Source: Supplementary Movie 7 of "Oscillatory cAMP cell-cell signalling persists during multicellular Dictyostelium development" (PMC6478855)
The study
The authors put a FRET sensor for cAMP, based on Epac1, into the social amoeba Dictyostelium discoideum and film cAMP inside living cells at successive stages of development after starvation. Starving cells gather by chemotaxis to cAMP and form streams leading to an aggregate.

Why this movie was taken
It is used to compare internal cAMP with movement in individual cells in close contact. It shows the end of an aggregation stream in one panel. The strain is not stated for this movie, but is presumably the wild-type Ax2. The grey image is most likely the FRET ratio (465/525 nm emission), where a higher ratio means more cAMP inside the cell. Coloured dots numbered 1 to 5 mark five tracked cells: 1 blue, 2 green, 3 magenta, 4 cyan, 5 red. Frames are 30 s apart, for about 56 min. The stated magnification is 10x; no clock or scale bar is visible in the first and last frames.

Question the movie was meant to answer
How does cAMP inside individual cells of a stream change over time, and how, if at all, does it relate to when and how fast each cell moves?

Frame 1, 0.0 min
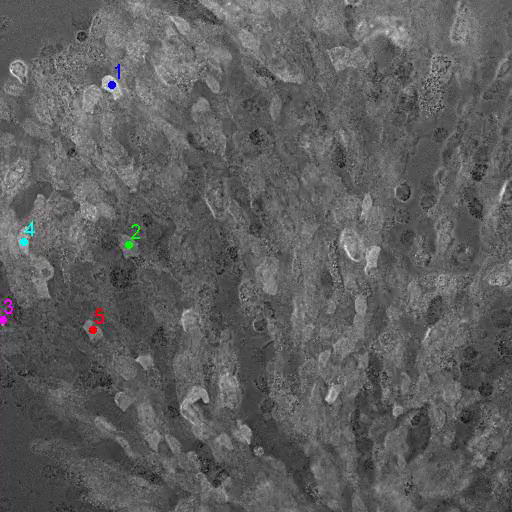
Starved Dictyostelium cells are gathering here by relaying cAMP to one another. In the known circuit, extracellular cAMP binds the receptor cAR1. Through G proteins and Ras, this directs actin-driven protrusion up the gradient and activates the adenylyl cyclase ACA. The cell then makes cAMP and secretes some of it to excite its neighbours. Receptor adaptation, RegA inside the cell and secreted phosphodiesterase outside end each pulse, so early aggregates typically produce waves every 5-6 min (PMC6345914). The Epac1 sensor reports only cAMP inside the cell, the relay response, and not the external gradient that cells follow. The movie therefore tests whether internal cAMP and movement rise and fall together once cells are in close contact.

The cells are already at the late streaming stage: many are elongated and packed into roughly parallel files separated by cell-poor gaps, presumably held together by developmentally induced adhesion proteins. The groups around cells 1 and 4 share a higher ratio than those around cells 2 and 5, so neighbours may already be in the same phase of relay, with cell 1 and a few scattered cells brighter still. Such differences could also come from baseline or sensor level; one frame cannot separate these, nor show direction of travel. Thin bright rims may reflect movement between the two emission exposures rather than local cAMP.

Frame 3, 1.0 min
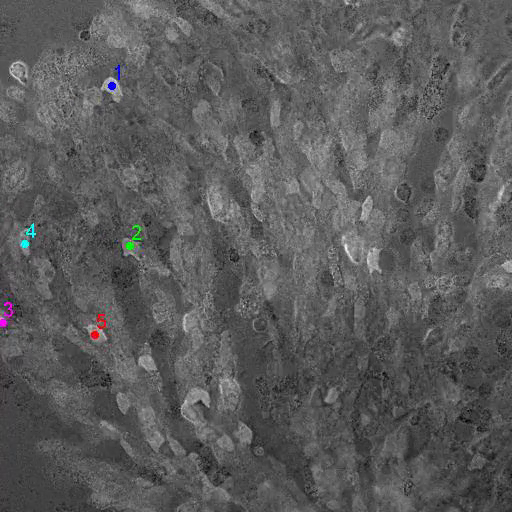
Neighbouring cells are changing their internal cAMP together, so the relay is still coordinated at this late stage. Over one minute the ratio falls step by step in the cells below cell 1 and around cell 4, while it rises in the files between the middle of the stream and the area around cell 5. Cells further away, on the far side of the stream, also dim. The bright groups seen at the start are therefore broad zones of high cAMP shifting through the tissue, probably as ACA is activated in newly stimulated cells while adaptation and RegA lower cAMP in those already excited. One minute is too short to establish a period or a firm direction.

Cell 1 dims together with its surroundings but remains brighter than they are. It therefore takes part in the relay from a higher ratio, which could mean a different cAMP baseline or a different sensor level. Cell 5 advances slightly along its file as it brightens, and cell 2 also brightens a little but hardly moves, so no link between cAMP and speed is yet clear.

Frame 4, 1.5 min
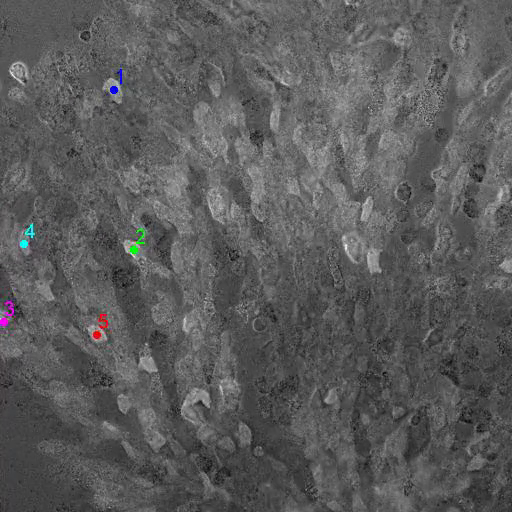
The zone of high cAMP is still shifting through the stream, with neighbouring cells entering and leaving the relay response in turn. Cells between cell 2 and the middle of the stream raise their ratio, as do those further up the files toward cell 1, while cells lower in the middle files dim. Around cell 1, the fall that began below it now reaches the groups beside and beyond it. Both changes fit a response spreading from mid-stream toward cell 1's side, with a second rise probably following an earlier one, though three time points cannot establish a direction or period. Cells that stay in place change ratio within 30 s, so cAMP signalling, not the travel of bright cells, moves the zone.

Cell 1 stays brighter than its neighbours but perhaps dims slightly, so it may respond from a high baseline. Cells 1 and 2 both advance a short way although their surroundings differ in phase, while cells 3, 4 and 5 barely move. Internal cAMP and speed are not visibly locked together yet.

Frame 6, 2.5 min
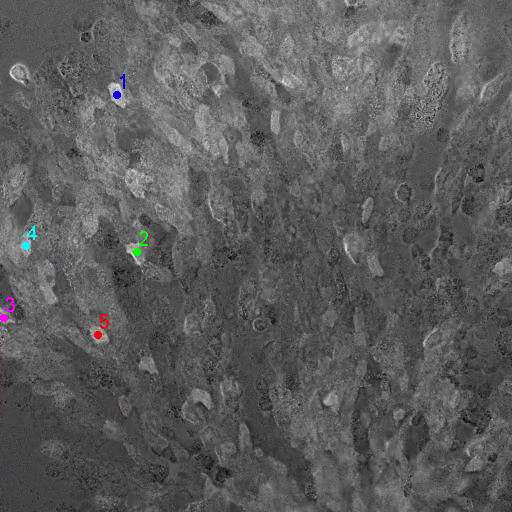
The relay response is now sweeping from mid-stream toward cell 1, with a trailing edge as well as a leading one. Mid-stream cells that were high dim over the minute, probably as they adapt and RegA degrades their cAMP, while cells between cells 1 and 2 and around cell 4 rise. The falling edge shifts a few cell lengths as the cells barely move, so signal passes from cell to cell far faster than they crawl. Files behind the falling zone, on the side away from the numbered cells, are also rising, probably the next wave.

The groups around cell 1 were high at the start, lowest at about 1.5 min and are still rising now. One cycle therefore probably lasts 3 min or more, still shorter than the 5-6 min pulses of early aggregation (PMC6345914).

Cell 1 brightens while stepping toward mid-stream, against the approaching wave, as chemotaxis predicts. Cells 2 and 4 make smaller steps the same way, and cell 5 hardly moves despite a high ratio, so high internal cAMP alone does not predict speed.

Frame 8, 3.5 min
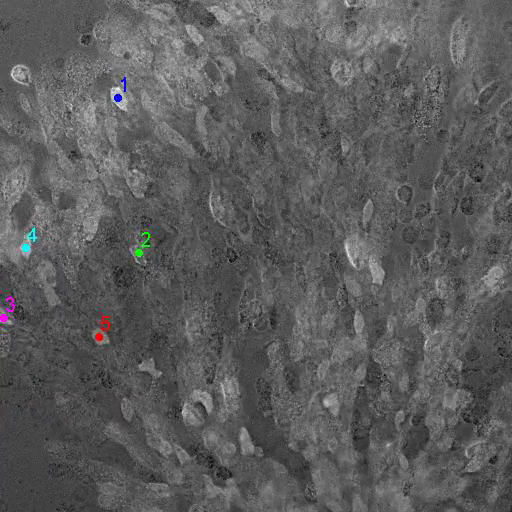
The relay wave now continues toward cell 1 while the next one follows behind it. The falling edge passes cells 2 and 5 by 3.0 min, then runs through the files between mid-stream and cell 1 by 3.5 min. Cells around cells 1 and 4 remain high. Behind the trough, cells in the lower files rise, and the new front has advanced toward mid-stream. Two zones moving the same way support the earlier idea of repeated waves. The trough probably consists of adapted cells whose cAMP RegA is degrading, and they should respond again as adaptation fades.

Cells 2 and 5 both clearly lose cAMP, cell 5 falling by most of its range, yet both creep forward, toward the oncoming wave. Cell 1 makes a slightly larger step at a high ratio, cell 4 a small one, and cell 3 barely moves. Cells can therefore keep moving as internal cAMP falls, probably because external gradients and neighbours guide them, but these steps are too small to rule out a delayed coupling.

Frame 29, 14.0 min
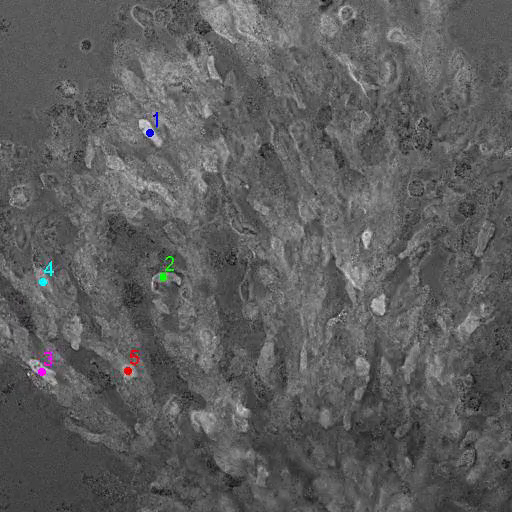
The stream is still running on repeated cAMP relay, and the cells are drawing in together while the waves travel outward past them. About three waves have passed since 3.5 min, each spreading from the stream's inner end to its outer files roughly twenty times faster than the cells crawl. In the latest cycle, high cAMP fades around cell 1 by about 12 min, builds mid-stream, reaches the files between cells 1 and 2 by 12.5-13 min and surrounds cell 1 again by 13.5-14 min. Cells around cell 1 peaked near 3.5, 7.5 and 11 min, so one cycle lasts about 3.5 min.

Since 3.5 min all five tracked cells have moved the same way, inward against the waves. Cell 3 travelled furthest, about twice as far as cell 2, the least, so a consistently bright cell like cell 1 is not simply faster.

A timing link is now hinted at. Cell 4 barely moves while its ratio is high, then advances as it dims and stays low. Cell 3 slows once it has brightened, and cell 1 moves as its surroundings rise. Cells probably climb the incoming gradient and pause near the peak. Cell 2 brightens with little advance, curved against a neighbour that may obstruct it.

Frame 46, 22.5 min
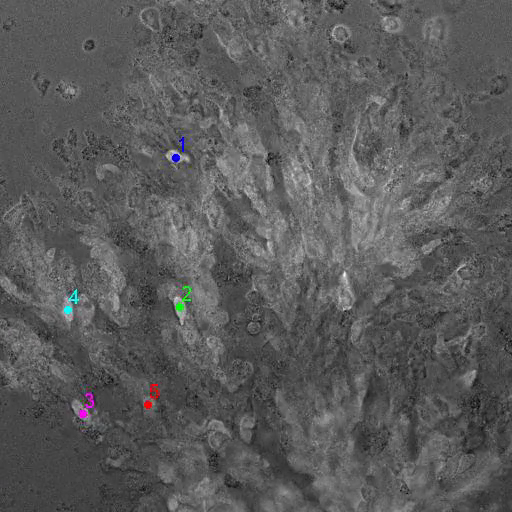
The stream is still drawing in under outward-moving relay waves, and the rhythm is stable. Cell 2 and its neighbours have high cAMP at 18.5-19.0 min, fall to a low at 20.0-21.0 and rise again by 22.0-22.5, a period of about 3.5 min. The same wave lights the cells below cell 1, then those around and beyond it, while the next builds mid-stream and spreads outward along the fanned files.

All five cells have moved further inward at much the same pace as before, cell 3 again the most. Cell 2, previously curved against a neighbour, is now straight and elongated along its path, perhaps because the obstruction has cleared.

Timing again fits pausing near the peak and moving outside it: cell 1 advances before its surroundings peak, nearly stalls at 20.0-21.5 min, and resumes after they dim, while cell 2 takes a large step at low cAMP. Cell 4 weakens the rule, still advancing as the cells around it near their peak. External gradients probably time the steps, with cell contacts adding variation.

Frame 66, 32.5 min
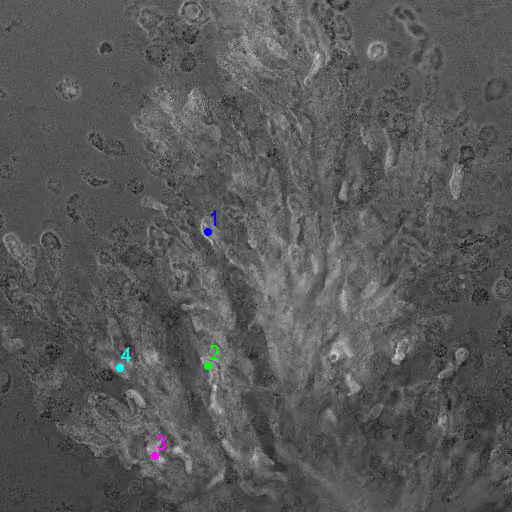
The stream is now contracting clearly faster under an unchanged relay rhythm. Cells 1, 2 and 4 have moved inward at 1.6-1.9 times their earlier pace since 22.5 min, and the surrounding cells have speeded up too, while isolated objects outside stay fixed. Tighter files and a longer history of regular waves may both help: in other aggregates, cells become faster and more persistent once waves come less than 4.5 min apart (PMC10027319). Cells around 2 and 4 have high cAMP at 29.0-29.5 min and are rising again by 32.0-32.5, so cycles are about 3.5-4 min. Each wave passes cell 1 at 30.0-30.5 and reaches the outermost groups by 31.5-32.0, while mid-stream cells are already rising again. The files now form clearer arms separated by gaps, probably through head-to-tail following and adhesion.

Cells 1, 3 and 4 have advanced similar distances. Cell 5 has moved least, so cell 3 has nearly caught it; its marker then disappears, which need not mean the cell is lost.

Cell 4 gives the clearest timing: it stalls while high and advances as it dims and stays low. Cell 1 likewise slows near its peak and steps furthest after the wave passes. Cell 3 advances while still bright, so the coupling is loose.

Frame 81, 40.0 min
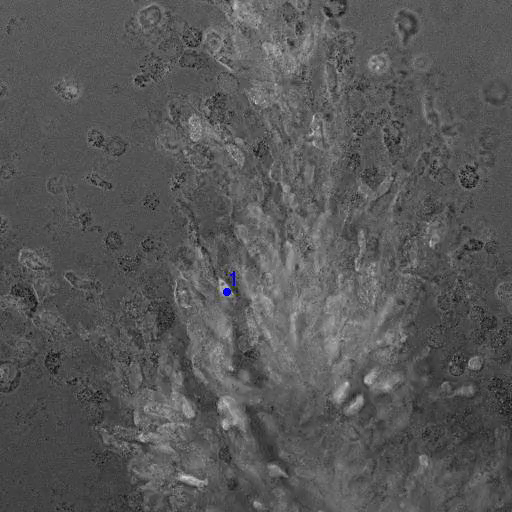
The stream keeps drawing in fast on an unchanged relay rhythm. High cAMP lies mid-stream at 36.5 min, surrounds cell 1 at 37.0-38.0 and reaches the outermost files by 39.0-39.5, while the next wave rises from the base by 38.0 and is again mid-stream by 39.5-40.0. A period still of about 3.5-4 min suggests that adaptation and cAMP breakdown reset the cells at the same pace despite closer packing. The outer groups have moved inward and the tail has narrowed, but several isolated cells remain where they were, so they are probably not responding effectively.

Cell 1 supports the loose timing rule: it slows as its surroundings peak, then takes its longest steps at 38.0-39.0 as they dim. Cell 4 almost stalls while bright at 37.0-37.5. Cell 3 fits as well: its ratio, brighter than its neighbours' throughout, falls to a low at 37.5, and it stretches and takes its longest steps at 38.0-39.0 as its own cAMP and theirs rise again with the next wave. Its steps turn partly sideways, perhaps along a neighbour. Cells can thus move on either side of a peak. Only cell 1 is still marked, which limits later comparison.

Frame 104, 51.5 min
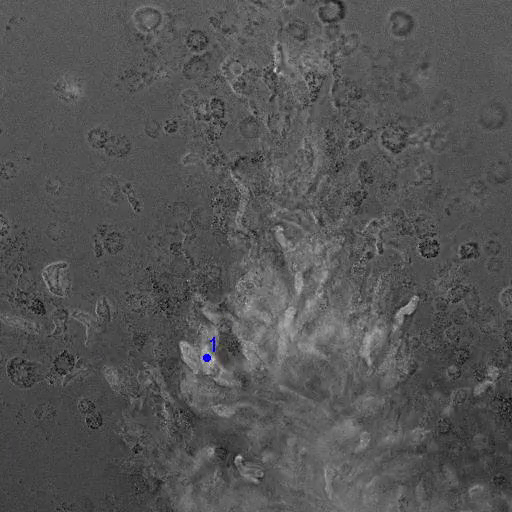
The stream has contracted further and its outer files have thinned, yet relay still runs at about 3.5-4 min per cycle. High cAMP mid-stream at 48.0 min moves to the outer files by 49.0-49.5 and fades there, while the base rises from 49.0 and the new zone is mid-stream again by 51.0-51.5. ACA activation, adaptation and cAMP breakdown therefore still reset together in a smaller, more crowded stream. Several isolated cells well outside have scarcely moved and their ratio shows no trace of the waves, so they are either not responding or carry too little sensor to show it.

Cell 1 has travelled well inward since 40.0 min but more slowly than before, along a path that bends away from the stream's midline, and still in steps. It stops at 47.5-48.0 as its surroundings peak, moves little until 49.0, takes its longest steps at 49.0-50.5 through the low and the start of the next rise, then slows as they brighten. Its long steps need not follow dimming directly, and here they fit the incoming gradient better. Cell 1 stays brighter than its neighbours, so timing relative to the wave, not its absolute ratio, seems to matter.

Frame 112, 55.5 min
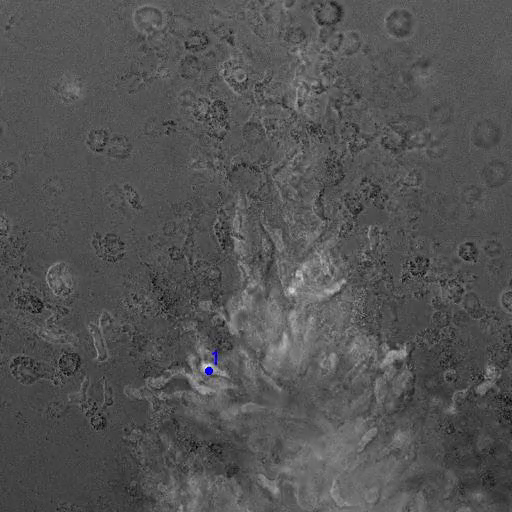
The stream completes one more relay cycle as it contracts. High cAMP mid-stream at 51.5 min moves into the outer files by 53.0 as the base rises, is mid-stream again by 54.0-55.0, and by 55.5 a trough has reopened behind it. That is about 3.5-4 min per cycle, so excitation, adaptation and cAMP breakdown still reset together, at nearly the same pace as earlier. Several rounded, isolated cells outside remain in place, unrecruited.

Cell 1 now moves at less than half its 22.5-40 min pace. It advances from 51.5 to 54.0 min while it and its neighbours dim and begin to recover, then nearly stalls at 55.0-55.5 once they have brightened strongly. Its largest step comes at 51.5-52.0, as the previous wave leaves, so movement is not confined to the rising phase.

Over the whole movie, the five cells move at about 1.2 times their usual pace while cAMP around them rises and at about 0.7 times just after it peaks. Each cell shows this, but it is clearest before 22.5 min, weaker from then to 40 min and no longer detectable in cell 1 afterwards. Internal cAMP probably marks wave phase, while external gradients and contacts guide movement; the tracks alone cannot establish cause.

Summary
Starved Dictyostelium cells relay cAMP from cell to cell: each probably senses it through cAR1, makes more through ACA, secretes some, then resets by adaptation and cAMP breakdown. The Epac1 ratio reports the internal part of this cycle. Arched zones of high cAMP run outward from the stream's inner end throughout, roughly twenty times faster than the cells crawl at first. The cycle lasts about 3.5 min early and 3.8 min later, while the waves slow by about a fifth. Meanwhile the cells move inward against the waves. All five tracked cells have advanced by 14.0 min; after 22.5 min the stream contracts faster, with cells 1, 2 and 4 at 1.6-1.9 times their earlier pace. By 40.0 min the tail has narrowed, only cell 1 remains marked, and isolated cells stay behind. By 55.5 min the outer files have thinned and cell 1 has slowed, yet relay persists.

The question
Largely answered for timing, not for cause. Internal cAMP oscillates in step with neighbours as each wave passes, and movement is modulated by the same rhythm. Cells move fastest while cAMP around them rises, about 1.2 times their usual pace, and slowest just after it peaks, about 0.7 times. All five cells show this, and the surrounding cells show a weaker version. Single cycles vary: cell 1 sometimes takes its longest steps as cAMP falls, sometimes as it begins to rise. Absolute level does not predict speed, as constantly bright cell 1 is not simply faster. The modulation is strong before 22.5 min, weaker until 40 min and not detectable in cell 1 afterwards. In other work, directed movement is suppressed when external cAMP is falling (PMC4272253), and frequent waves make cells move more persistently across the whole wave (PMC10027319). Both fit, but the external gradient is unseen here.

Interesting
First, isolated cells well outside the stream hold position between 40.0 and 55.5 min, and their ratio shows no wave. They may lack contacts, be developmentally delayed, or be dead; I am confident they stay, not why. Their dark, speckled ratio may only mean weak sensor signal. A viability dye and a cAMP pulse from a micropipette would distinguish these.

Second, the rhythm changes little, lengthening slightly, while the stream shrinks, crowds and changes speed. A pacemaker nearer the aggregate centre may set it, rather than local cell number; sure of the rhythm, unsure of the cause. Cutting the stream from its centre, or filming both together, would test this.

Third, cell 1 stays brighter than its neighbours for most of the movie yet rises and falls with them and migrates. It may hold more basal cAMP, through low RegA or a cell-type bias, or differ in sensor behaviour; I cannot say which. Calibrating the sensor, expressing a cAMP-insensitive version, and adding prestalk and prespore reporters would help.

